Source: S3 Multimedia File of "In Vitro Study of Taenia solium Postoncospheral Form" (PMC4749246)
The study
The authors co-culture activated oncospheres (larvae released from the eggs) of the pork tapeworm Taenia solium with mammalian feeder cells. They aim to obtain the postoncospheral form, the stage between the oncosphere and the cysticercus (the larval cyst), and to study its morphology and antigenic proteins at 15, 30 and 60 days.

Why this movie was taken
It is part of the description of live parasites at the three ages; this one is the 60 day age. Parasites were grown with human intestinal HCT-8 cells at 37°C in 5% CO2, with free-floating forms moved to fresh HCT-8 monolayers every three days. Cultures were inspected with an inverted light microscope. The view is a single transmitted-light panel with no fluorescent marker; the large rounded bodies are the postoncospheral forms. There is no visible clock or scale bar in the frames supplied; the frame interval, playback speed and magnification of the movie are not stated.

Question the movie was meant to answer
What motility, if any, do 60 day postoncospheral forms show, and what is their body shape over time?

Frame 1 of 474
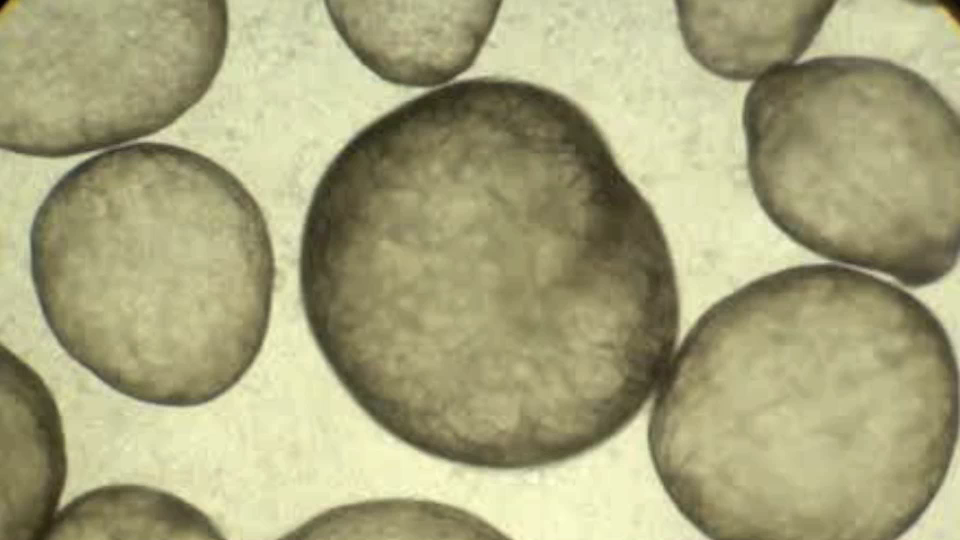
Each rounded body is a young tapeworm that, after 60 days beside human intestinal HCT-8 cells, has grown from a microscopic oncosphere into a bladder. In taeniid larvae generally, the bladder wall is a living syncytial tegument that absorbs nutrients, with its nucleated cell bodies and thin muscle fibres lying beneath, all around a fluid-filled cavity. Since the fluid hardly compresses, muscle shortening in one part of the wall should indent it and push fluid elsewhere, changing the body's shape without changing its volume. The movie asks whether these larvae still make such movements.

The vesicles look intact and distended: their outlines are smooth and continuous, darker at the rim where light crosses the wall edge-on, and paler over the middle, as expected of a hollow body. They vary in size, suggesting unequal growth. None shows a recognisable scolex, so they look like pre-cysticercus bladders. Fine mottling and streaks over the central larva may be wall folds or fibres; this contrast cannot identify them. That larva also has a notch in one flank with a dark shadow running inward, and a neighbour has a drawn-out corner. I suspect local wall contraction, but a fixed fold or an early invagination would look the same in one frame; only change over time can decide.

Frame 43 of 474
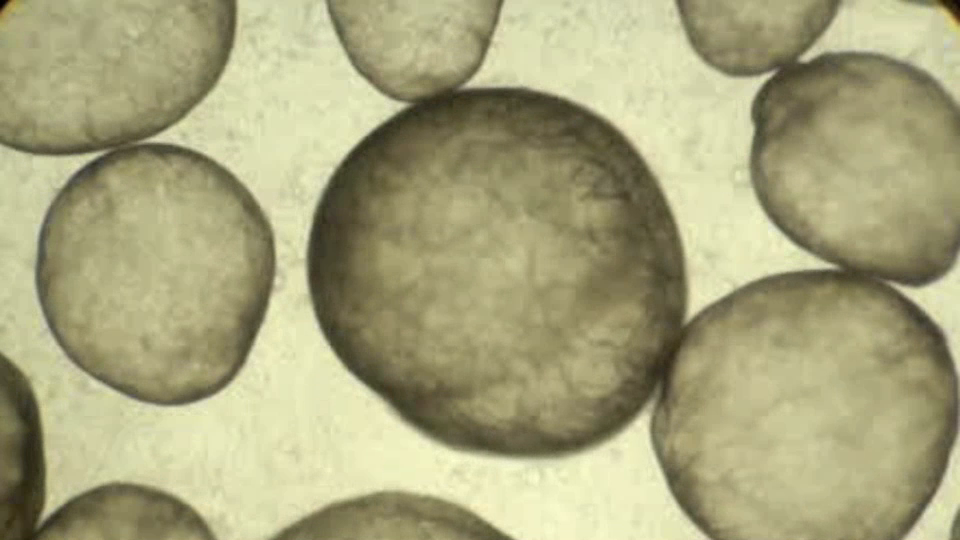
The central larva's wall is contracting and relaxing: the notch noted earlier was a temporary contraction, not a fixed fold or an early invagination. It becomes shallower first and the flank rounds out, while the shadow running inward from it fades. As it disappears, the wall on the roughly opposite flank flattens, then bends slightly inward. Probably muscle fibres beneath the tegument relax at the first site and shorten at the second, with the cavity fluid pushing the slackened wall back out. I see no indentation travelling around the rim between the two, so separate local contractions fit better than a continuous wave, although one could cross the unseen faces.

Fine creases remain where the notch was, perhaps wall not yet fully stretched. The neighbour with the drawn-out corner has rounded that end, while the slight pinch already present at its opposite end tightens into a small nick on each side. Contacts and drift may shift whole larvae slightly, but do not readily explain localised dents on free flanks. At 60 days, then, at least some larvae are motile.

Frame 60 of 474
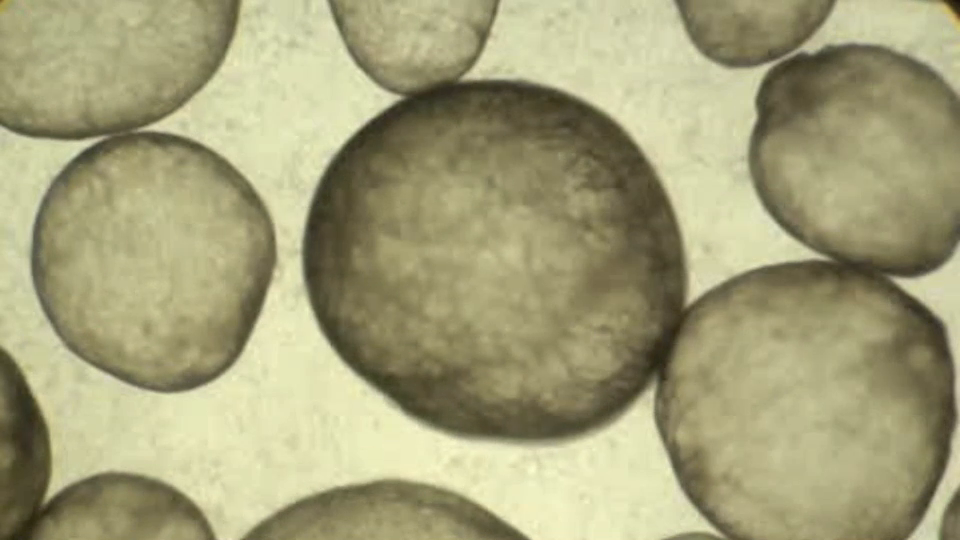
Two touching larvae are now contracting. In the neighbour pressed against the lower flank of the central larva, the side away from that contact has pulled into an angular shoulder with a flatter flank below, and a shadow has built up gradually inside it. This resembles the central larva's earlier notch on a smaller scale, so probably a patch of muscle under the tegument is shortening and buckling the wall. Because this flank is free, direct pushing by a touching larva is unlikely.

The central larva is not at rest either. The inward bend on its second flank becomes shallower, but the dark, creased wall beside it does not clear; it spreads toward the free lower end. Probably muscle is easing where it shortened first while neighbouring muscle is drawn in. The body is slightly broader and shorter, as expected if fluid redistributes.

The pinch in the upper neighbour persists, with the end beyond it more knob-like and a darker band crossing the body between its nicks, suggesting a sustained partial ring of contraction. The smaller larva on the opposite side becomes slightly more angular. All shift together with the specks on the dish between them, so that displacement is a moving view, not locomotion.

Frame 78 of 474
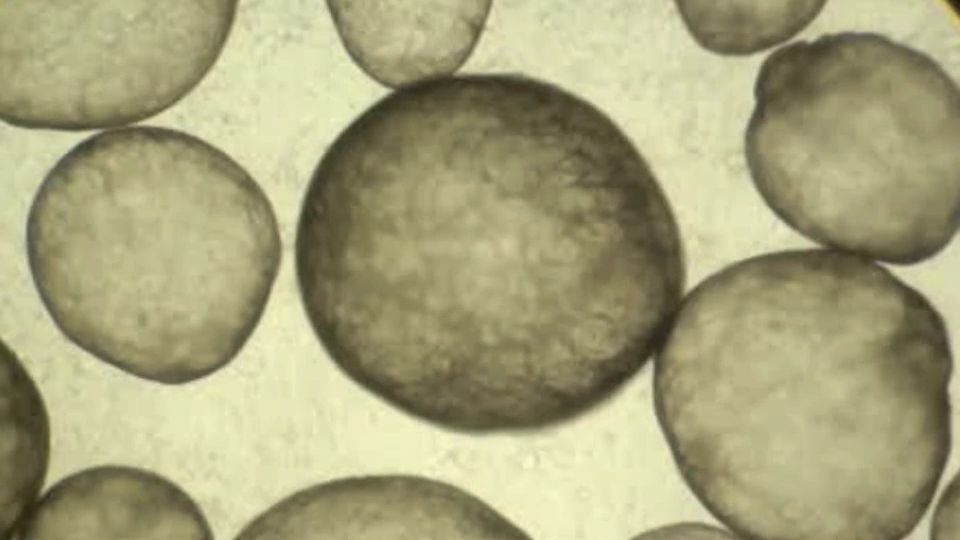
A contraction is now sliding along the central larva's wall. The dark, creased patch that lay on its second flank passes onto the free lower end, toward the lower neighbour, covering roughly 30° of the outline since the last note. The lower end flattens slightly as the patch crosses it, while the flank behind rounds out and pales. Fine texture elsewhere in the wall keeps its place, so the body is not simply rotating. Probably muscle relaxes behind and shortens ahead, which makes a spreading contraction more likely here than a fixed local one. No larva touches this part of the wall.

The neighbour touching the central larva's lower flank is still contracting its free side. The angular shoulder has become a shallow dent with a rounded bulge above it, and the shadow inside has grown darker and more compact, as expected if the wall is buckling further inward. Meanwhile, its opposite flank, just below the contact, loses a slight corner and rounds out, probably because displaced fluid stretches slacker wall, though local relaxation could also round it.

The smaller larva across the central one grows slightly broader but keeps its blunt corners. The pinch and knob in the upper neighbour also hold, so some deformations last much longer than others.

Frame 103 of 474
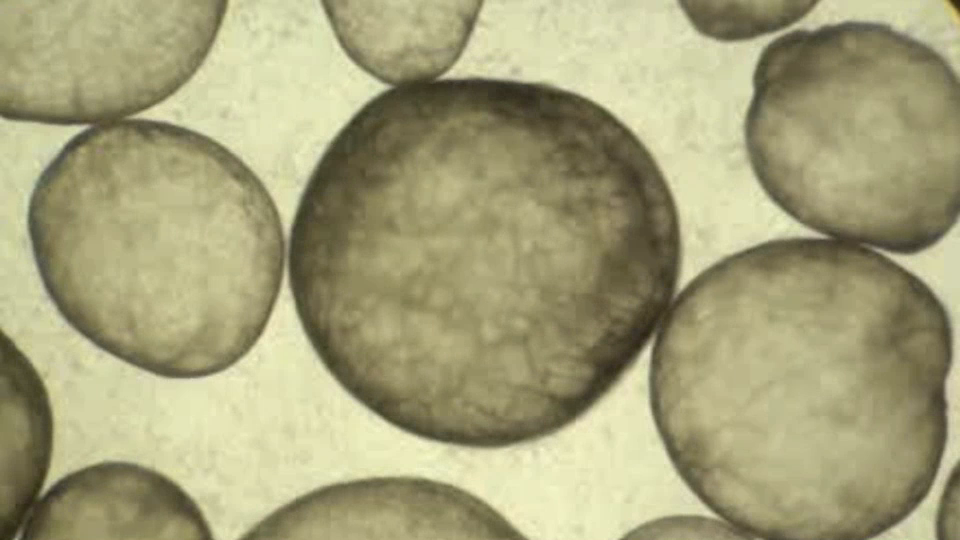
The contraction in the central larva reaches the flank facing the lower neighbour. The lower end it has left becomes paler, smoother and more bulging, whereas the dark creasing and short streaks are now strongest beside that flank, which flattens. Since frame 43 the creased patch has covered roughly 80° of the outline, so it is better read as one slow wave of muscle shortening, with fluid refilling the wall behind it, than as separate contractions. Contact may help flatten the flank, but would not make a patch travel to it. A second flattening appears at the end beneath the upper small larva, well separated along the rim; it could be another contraction or the far end of a band crossing an unseen face.

The smaller larva across from it also reshapes: its corners soften, the flank nearest the central larva fills out, and the opposite lower flank straightens, leaving an oblique oval. Their gap nearly closes, through shape change and probably some drift.

In the lower neighbour, the dent sharpens and sits slightly farther down the free flank, below a rounder bulge, yet its inner shadow fades. Contraction there may be shifting locally rather than simply deepening. The upper neighbour's pinch softens slightly but persists.

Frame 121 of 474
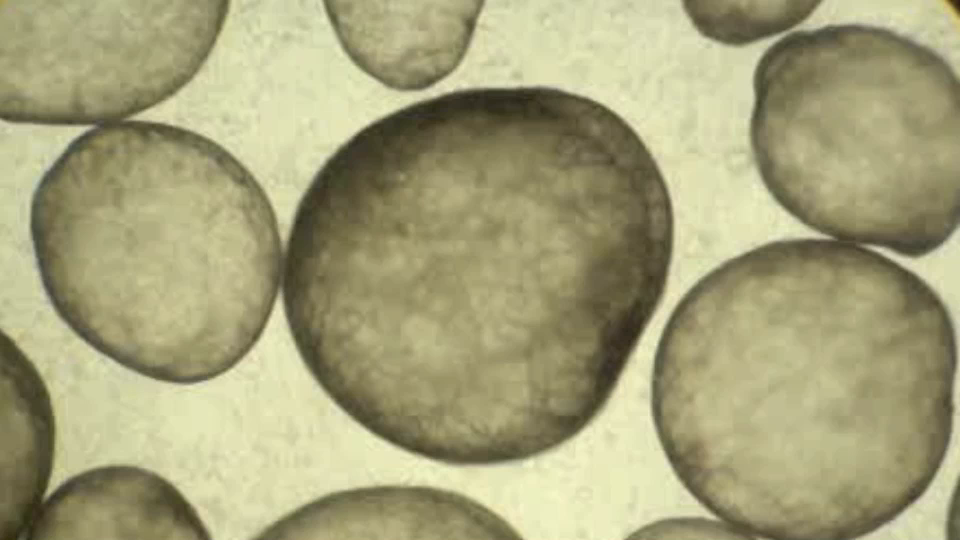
The central larva's contraction deepens on the flank facing the lower neighbour: the flattened wall becomes a shallow inward bend and the shadow beside it darkens. A clear gap opens there as the bend forms, so the neighbour cannot be pressing it in; this strengthens the case for the larva's own muscle. The wall above the bend rounds into a lobe and the lower end bulges farther, probably as cavity fluid is displaced to either side. The shoulder beneath the upper small larva also flattens, helping to separate the two, although drift contributes.

Meanwhile, the lower neighbour relaxes. Its dent shallows progressively to a small nick, the inner shadow fades and the body becomes nearly round. The fading shadow I read earlier as a shifting contraction was more likely the start of this relaxation. One larva thus contracts while another recovers, again without obvious synchrony. The upper neighbour's knob is smoother but its pinch remains; the small larva opposite barely changes.

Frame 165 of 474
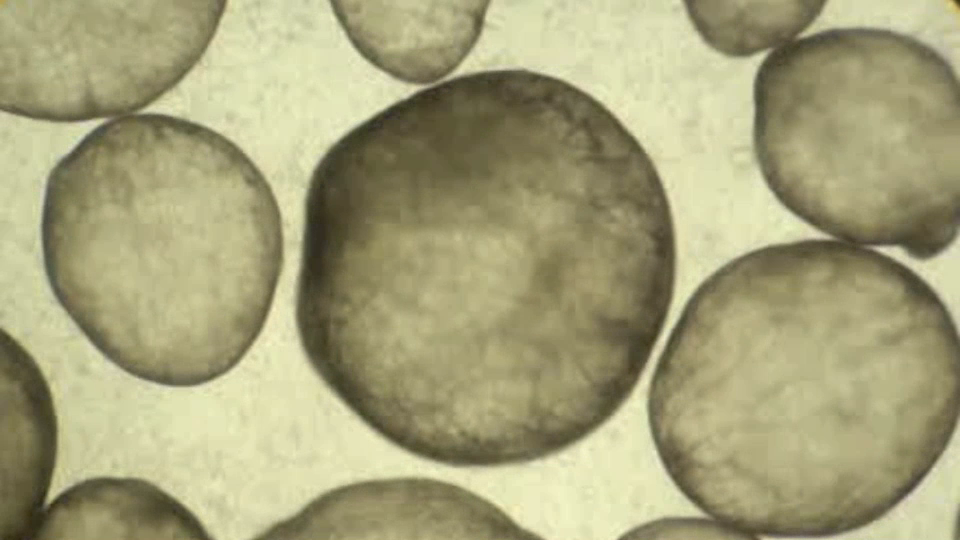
The central larva's contraction shifts to its other side. The inward bend facing the lower neighbour first tightens into a dark notch, then relaxes until that flank is round again. Before it has gone, the shoulder beneath the upper small larva bends inward, followed by the flank facing the small larva opposite, leaving a blunt corner between. A gap opens along that second flank, so contact cannot be pressing it in. Muscle is probably shortening there while fluid refills the relaxed side. The shadow beneath the shoulder also broadens inward, perhaps because the buckled wall spreads over an unseen face.

The contraction again advances the same way round the outline as the wave along the lower end did. This time it steps rather than slides: the shoulder bend is deepest near frame 147 and the flank bend near 160, and the corner between them persists. That fits spread from one muscle patch to the next with a delay; two overlapping local contractions remain possible.

The upper neighbour's long-lived pinch softens, while its end beside the lower neighbour narrows into a small knob. The small larva opposite becomes narrower and more egg-shaped. The lower neighbour stays rounded, with its free-side nick no longer evident.

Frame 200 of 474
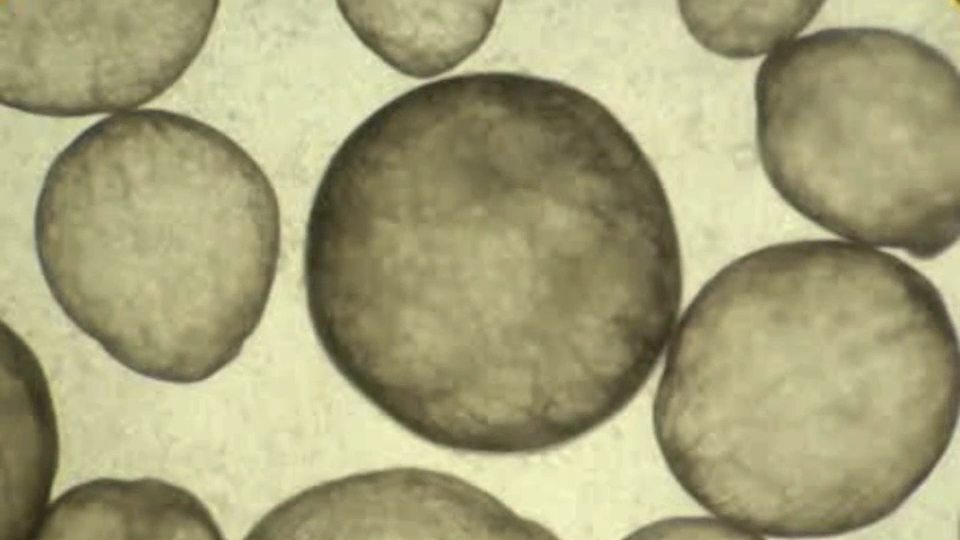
The central larva is relaxing. The bend facing the small larva opposite fills out gradually, the corner below it softens, and the shoulder rounds up while its broad shadow breaks up and fades, leaving the body nearly circular. Unbuckling of the wall explains the vanishing shadow, supporting the earlier link between shading and contraction. The free lower end draws in as the dented side fills, probably returning fluid to it. Yet the outline also becomes slightly smaller overall, so some fluid may have moved along the viewing axis, deepening the larva. The darker rim at that lower end could mean a new contraction starting there.

The small larva opposite now becomes active: its lower end narrows into a blunt tip, with slight indentations on both sides. Nothing touches it there, so a partial ring of muscle shortening is plausible. The upper neighbour's small knob broadens and its notch shallows, suggesting relaxation. The lower neighbour stays rounded, slightly flattened where the central larva now meets it, which contact alone could explain.

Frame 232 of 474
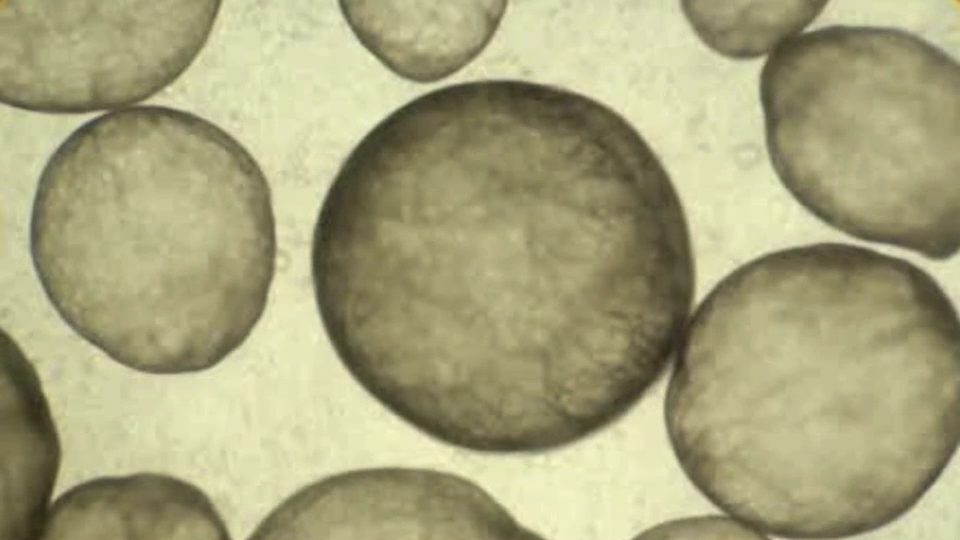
The central larva finishes relaxing and stays rounded. The remaining shadow inside it breaks up and fades steadily, as expected when buckled wall flattens out, while the body becomes slightly broader and shorter. The dark rim at its lower end produces no dent, so my suggestion of a new contraction there is not supported. Instead, fine, short creases sharpen and the rim darkens on the flank beside the lower neighbour. Muscle there may be starting to shorten and pucker the tegument, but that wall touches the neighbour, so compression could also wrinkle it.

The small larva opposite relaxes its narrowed end: the blunt tip widens and the side indentations largely smooth out, leaving only slight unevenness. This reversibility favours muscle tone over a fixed growth form. Meanwhile, the upper neighbour becomes more oblique and tapered, its lower flank straightening towards a pointed end and its opposite end regaining a slight pinch, probably renewed contraction. The lower neighbour keeps its rounded shape while shifting slightly.

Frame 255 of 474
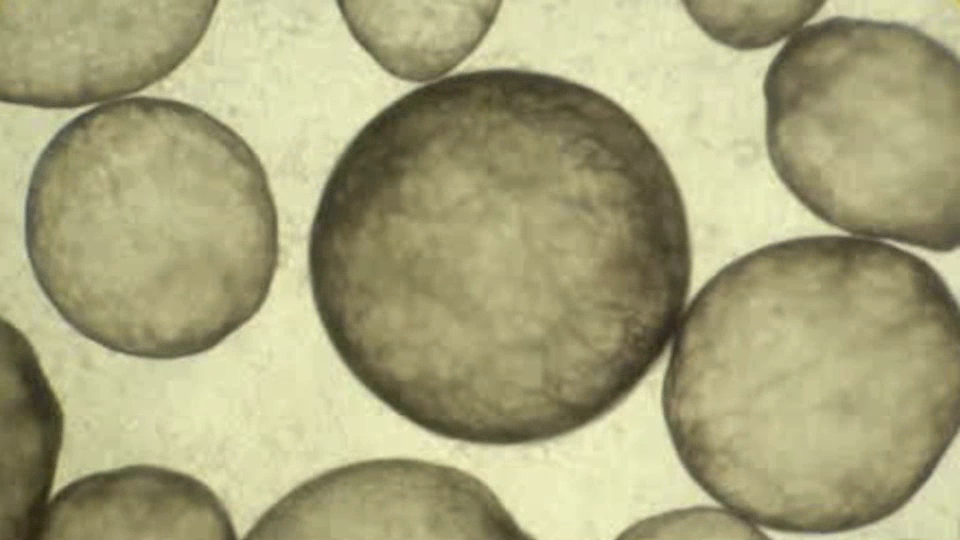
The small larva opposite the central one is almost relaxed. Its narrowed lower end draws in gradually, most of the unevenness along the flank facing the central larva smooths out, and the body becomes slightly shorter and broader, now nearly circular. Muscle tone has probably fallen over most of the wall, letting fluid pressure set the rounded resting shape. A faint flattening remains on its lower flank toward the central larva, so the wall is not wholly slack.

The central larva also stays round and keeps its size. The creases beside the lower neighbour soften and no dent forms, so my suggestion that a contraction was starting there is not supported; residual folding or contact compression fits better.

The upper neighbour remains active. The pinch at its end away from the lower neighbour sharpens into a small nick with a darker patch inside, as expected of wall buckling under local muscle shortening, while its pointed opposite end becomes blunter and meets the lower neighbour. Contact may help blunt that end, but cannot explain the free-side nick. The lower neighbour also begins to change: its free lower flank, away from the central larva, straightens and then bends very slightly inward, with nothing touching it. The shared displacement is drift.

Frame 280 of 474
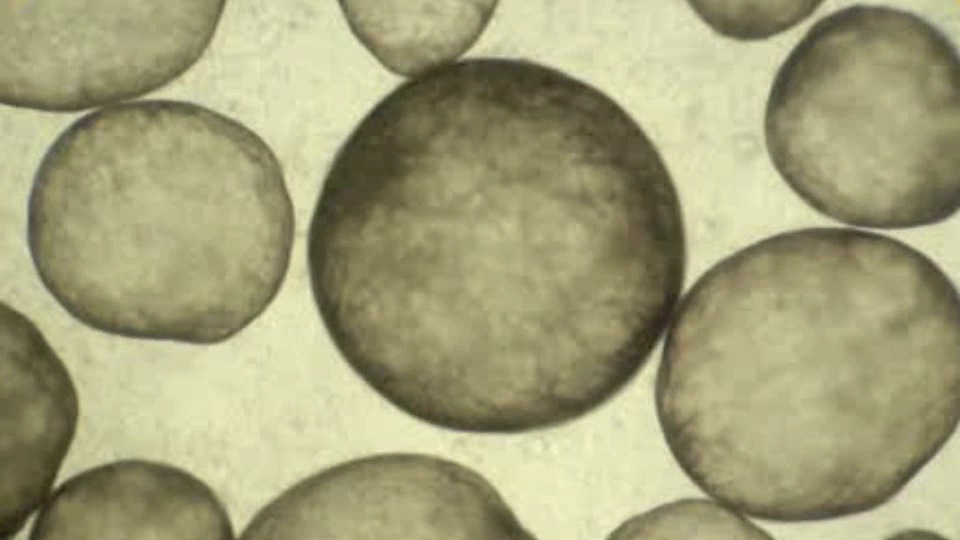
The small larva opposite the central one contracts again soon after rounding up, so its relaxation was a pause rather than the end of its activity. The faint flattening on its lower flank toward the central larva first becomes a shallow dent. That dent then fills while the adjoining lower wall flattens gradually, leaving a blunt corner between them. The body becomes shorter and broader and bulges toward the central larva. Nothing touches the flattening wall, so muscle is probably shortening there, with fluid pushed sideways. The shift from one patch to the next could be short-range spread or two overlapping contractions.

The lower neighbour's contraction also holds: its free lower flank stays flattened and the body lengthens into an oblique oval, probably as fluid is pushed toward its two ends.

The upper neighbour relaxes instead: its nick smooths out, its tapered end draws in and it becomes nearly round. Losing that long-lived pinch argues that it was sustained contraction, not fixed anatomy.

The central larva stays round, though shading deepens inside its shoulder beneath the upper small larva. Without a dent, this could be folding on an unseen face or slight rotation.

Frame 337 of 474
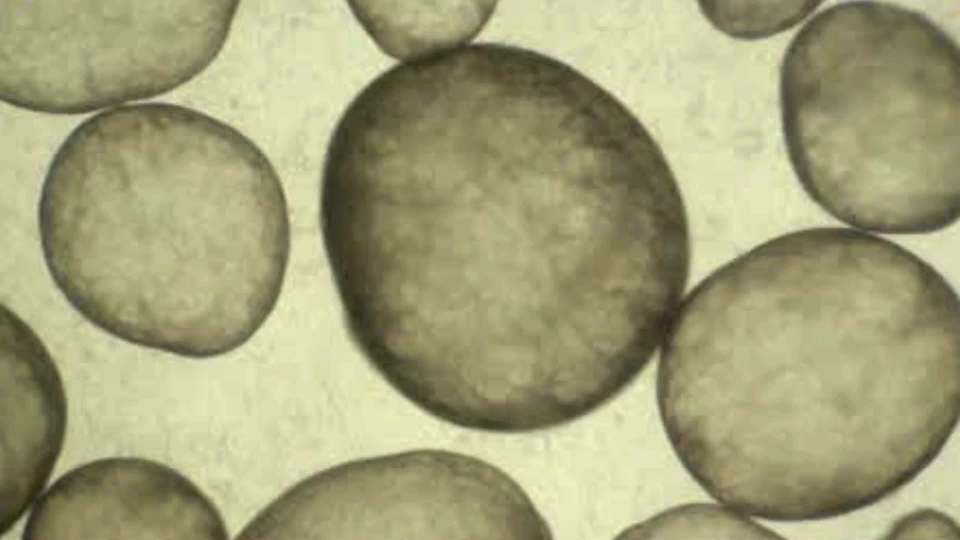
A contraction passes along the central larva's wall. The shoulder beneath the upper small larva flattens and puckers first, then the flank facing the small larva opposite straightens progressively downward, with the dark shading following. The shoulder fills out behind it and the body becomes a tilted oval, probably as muscle relaxes there and fluid returns. This repeats the earlier shoulder-to-flank order and runs the same way round the outline, so spread between neighbouring muscle patches now looks more likely than coincidence. The shoulder shading I thought might be rotation or an unseen fold was probably this contraction beginning. The flank stays free, so contact cannot flatten it.

The small larva opposite briefly deepens the indentation beside its blunt lower corner, then smooths both while its lower outer flank straightens obliquely. Its body narrows and lengthens, suggesting that tone shifts rather than disappears.

The upper neighbour's rounded rest also ends: its free flank toward the central larva flattens and the body lengthens, probably renewed contraction. The lower neighbour stays an oblique oval. Its free lower flank dents slightly near frame 300 and then partly fills, while its upper flank straightens, so it too is active on its own timing.

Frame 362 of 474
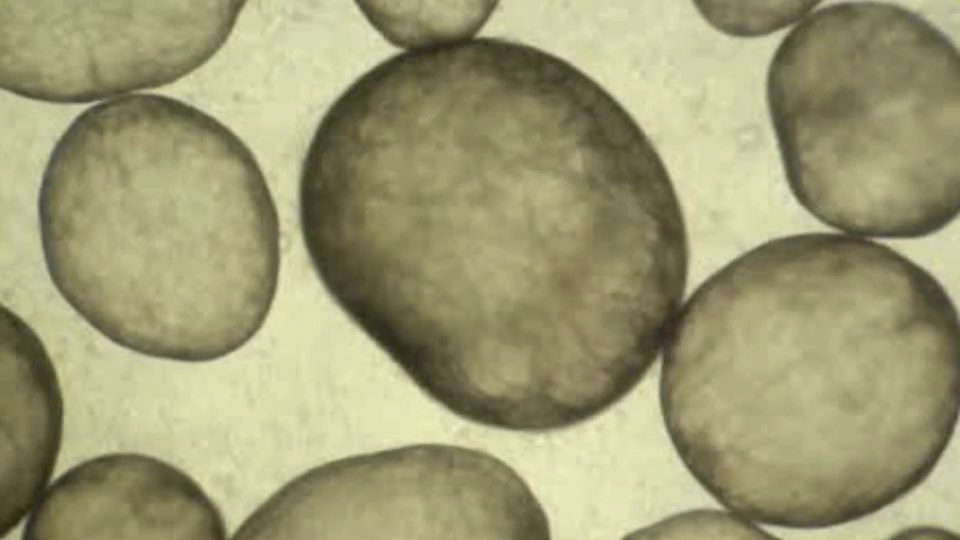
The contraction in the central larva keeps travelling down its wall. The straightened part and its dark shading move together along the flank facing the small larva opposite, toward the free lower end, where the wall finally bends slightly inward. Behind it, the upper flank and shoulder bulge outward, probably as muscle there relaxes and displaced fluid refills it. This gradual, continuous shift is a clearer and deeper version of the wave that crossed the lower end earlier. It looks like slow peristalsis; in cysticerci of the related Taenia crassiceps, ordered longitudinal and circular muscles are held responsible for peristaltic-like contractions in culture (PMC11196405). No larva touches the bending wall.

The upper neighbour's contraction deepens: its flattened free flank dents slightly beneath a new bulge, and a dark band spreads inward, probably buckled wall. The small larva opposite narrows and lengthens into a smoother egg shape, losing most of its blunt lower corner, so its tone is still redistributing. The lower neighbour changes from an oblique oval to nearly circular, probably by relaxing. Several larvae therefore remain motile, each on its own timing.

